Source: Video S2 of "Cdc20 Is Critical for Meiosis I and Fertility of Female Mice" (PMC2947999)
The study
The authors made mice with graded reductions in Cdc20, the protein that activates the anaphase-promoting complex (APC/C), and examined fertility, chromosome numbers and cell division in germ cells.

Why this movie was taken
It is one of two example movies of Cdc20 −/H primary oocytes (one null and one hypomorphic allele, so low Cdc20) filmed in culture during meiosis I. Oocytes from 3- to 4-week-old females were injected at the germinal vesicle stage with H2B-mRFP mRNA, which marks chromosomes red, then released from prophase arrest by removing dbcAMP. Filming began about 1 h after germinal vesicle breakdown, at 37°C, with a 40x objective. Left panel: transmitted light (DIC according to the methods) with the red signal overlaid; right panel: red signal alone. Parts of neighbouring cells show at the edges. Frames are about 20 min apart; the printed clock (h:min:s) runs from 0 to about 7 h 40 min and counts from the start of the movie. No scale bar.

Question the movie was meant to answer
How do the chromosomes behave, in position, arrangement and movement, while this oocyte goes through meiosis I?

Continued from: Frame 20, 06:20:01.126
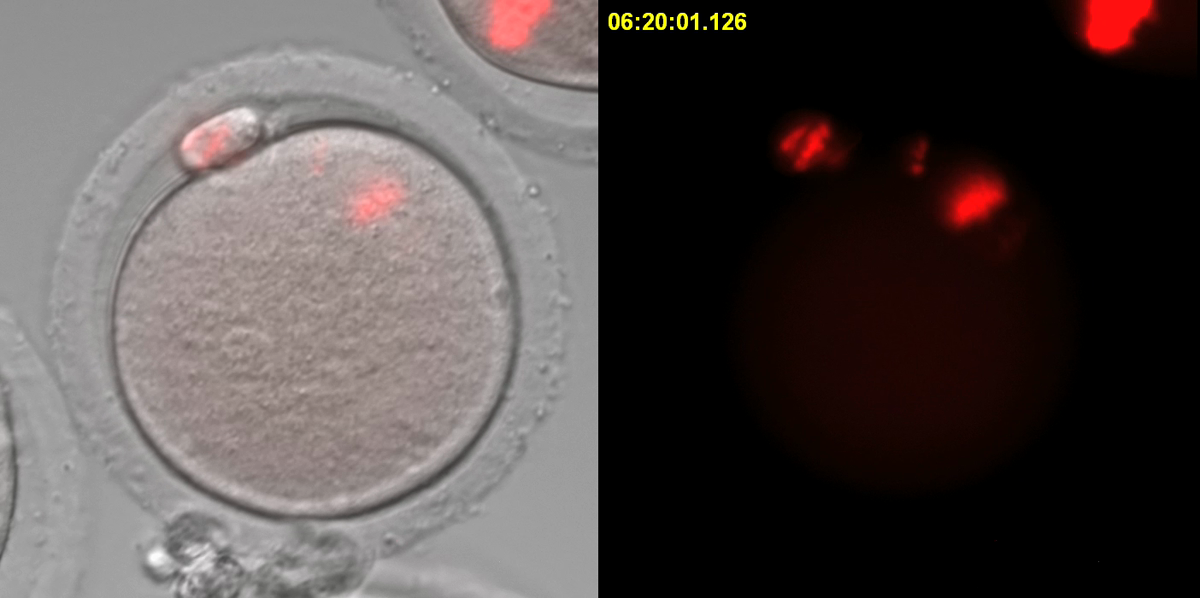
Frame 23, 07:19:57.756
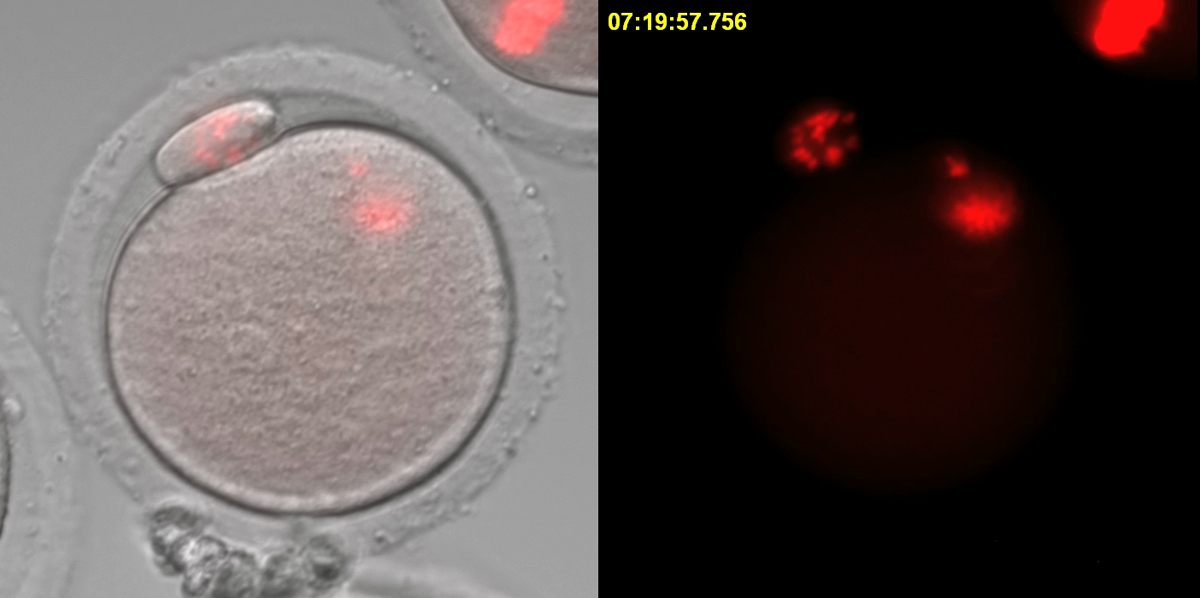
The oocyte is holding its meiosis II chromosomes together, but alignment remains incomplete about 8 h 20 min after breakdown. H2B-mRFP shows the dense bar broadening while its axis turns by some 40°, with fluctuations. The outlying clump swings round the group in the same sense while the granules stay still, so the spindle has probably rotated within the cytoplasm and carried the clump at one end. Its presumed axis now points more steeply toward the cortex, though tilt may explain the broader plate. The sets do not separate again; normal oocytes arrest at metaphase II because EMI2 restrains APC/C-Cdc20, but that arrest is not established here.

The clump comes closer to the bar by 6 h 40 min, then stays apart and becomes more compact. This supports its lying in the oocyte, perhaps as one or a few chromosomes held near a pole but not aligned. The fainter patch opposite spreads into a diffuse arc that swings with the group, weakening its earlier reading as a chromosome; it may be light from outside the focal plane.

In the polar body, the chromatin spreads into separate condensed clumps, with no nucleus visible. It lengthens again, so its earlier smaller look was probably a matter of orientation or focus rather than shrinkage.

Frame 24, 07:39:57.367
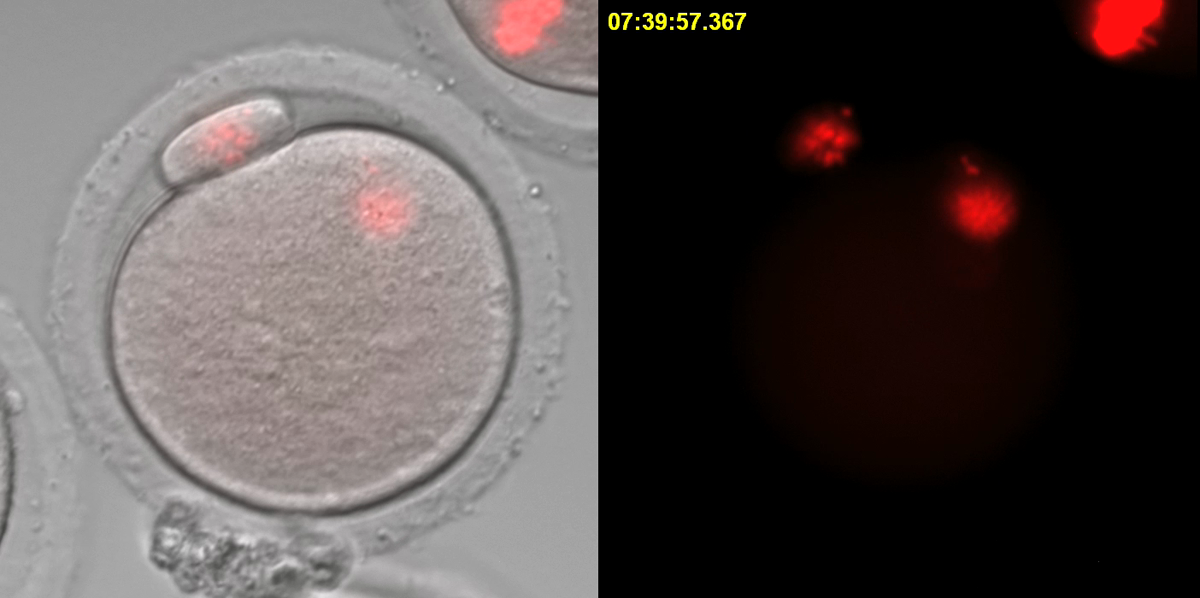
The oocyte ends the movie with condensed chromosomes on what is probably a meiosis II spindle, about 8 h 40 min after breakdown, and no second separation. H2B-mRFP shows the broad bar rounding into a disc of closely packed short rods. The outlying clump swings a little farther round the group and now lies between it and the cortex, so the spindle has probably kept turning and may point almost straight at the surface. The rounder outline also suggests tilt toward face-on, or a loosening plate. A stable metaphase II arrest is therefore still not shown.

The small clump stays outside the group, only slightly closer than before, and again shows two joined parts. It has now been apart for about 100 min, longer than normal meiosis II congression usually takes (70 ± 20 min; PMC6680117), so it is probably one or a few chromosomes without stable two-sided attachment. A link to the chromatin that trailed at anaphase I remains possible but is unproven, because that remnant was much fainter.

The polar body's clumps draw closer together, or are seen from another angle. Overall, low Cdc20 allowed anaphase I without obvious delay here, but with trailing chromatin and a persistently unaligned clump; aneuploidy would need a chromosome count.

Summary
Removing dbcAMP lets CDK1 rise, the germinal vesicle break down and bivalents condense onto a spindle without centrioles. Cdc20 then activates APC/C, which removes securin and cyclin B1 so that separase can part homologues. These molecules are known from other work; the movie shows only H2B-mRFP chromosomes and cell shape.

From 0 to about 2 h on the clock (breakdown was about 1 h earlier), the oocyte kept its chromosomes in an irregular, off-centre cluster, broad and flattened for the first hour and then repeatedly changing shape. By 2 h 20 min they formed a short bar with projecting material, and by 3 h 40 min a smoother, metaphase-like bar. Two sets were apart by 4 h, and a polar body bulged out by 4 h 20 min, while a faint streak trailed from the oocyte's set. The polar body became a smooth oval by 5 h. The oocyte re-formed no nucleus: its chromosomes loosened, spread as short rods at 5 h 40 min, closed into a bar by 6 h 20 min and ended as a compact disc with a small clump outside. No second separation occurred.

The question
The movie answers this partly. Position: the chromosomes began off-centre, moved slightly toward the cortex until 1 h 20 min, fell back, and slid about 20° round the periphery (2 h to 3 h 20 min) while the granules scarcely turned. After division the oocyte's set rose toward the cortex (4 h 20 min to 5 h 40 min). Arrangement: they went from an irregular cluster (0) to an imperfect bar (2 h 40 min), with a metaphase-like plate only at 3 h 40 min. Movement: they separated by 4 h, and one set entered the polar body (4 h 20 min) while chromatin trailed between the sets. This low-Cdc20 oocyte therefore divided without obvious delay, about 5 h after breakdown against 7-9 h in one study of normal oocytes (PMC6168559), but probably with lagging chromatin. Blur, tilt and 20 min intervals prevent chromosome counts, so missegregation is unproven. One cell without a control cannot tie the disorder to low Cdc20. Age matters too: a preprint reports lagging in 92% of oocytes from 3-week-old mice, against 15% in young adults (PMC13192740), and this donor was 3 to 4 weeks old.

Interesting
1. A small chromatin clump stays outside the meiosis II group from 6 h to the end. It holds roughly 3-7% of the group's signal, about one dyad's worth, and swings with the turning plate as if held near one spindle pole. It is several times brighter than the last anaphase remnant, so it may be a dyad that failed to congress. I am fairly sure it is separate, but unsure of its origin or identity. Faster 3D imaging with kinetochore labels, then chromosome spreads, would test this.

2. The metaphase-like bar points roughly toward the cortex, so the spindle would lie along the surface, yet the sets end up along a line nearly perpendicular to it by 4 h 20 min. The spindle may rotate during anaphase, which could disturb segregation; most normal oocytes in one study began anaphase already perpendicular (PMC6168559). I am moderately sure of the reorientation, less so of its mechanism, because the whole oocyte may also have turned. Tubulin and actin imaging, with controls and mild actin inhibition, would test it.

3. A neighbouring oocyte, partly in view, shows one bright chromosome mass from 3 h 20 min to the end. It may not have divided, suggesting that oocytes differ in reaching sufficient APC/C activity. Confidence is low, since it is cropped and its earlier history is unknown. Filming whole cohorts with a securin or cyclin B1 reporter, then measuring Cdc20 in each oocyte, would test this.

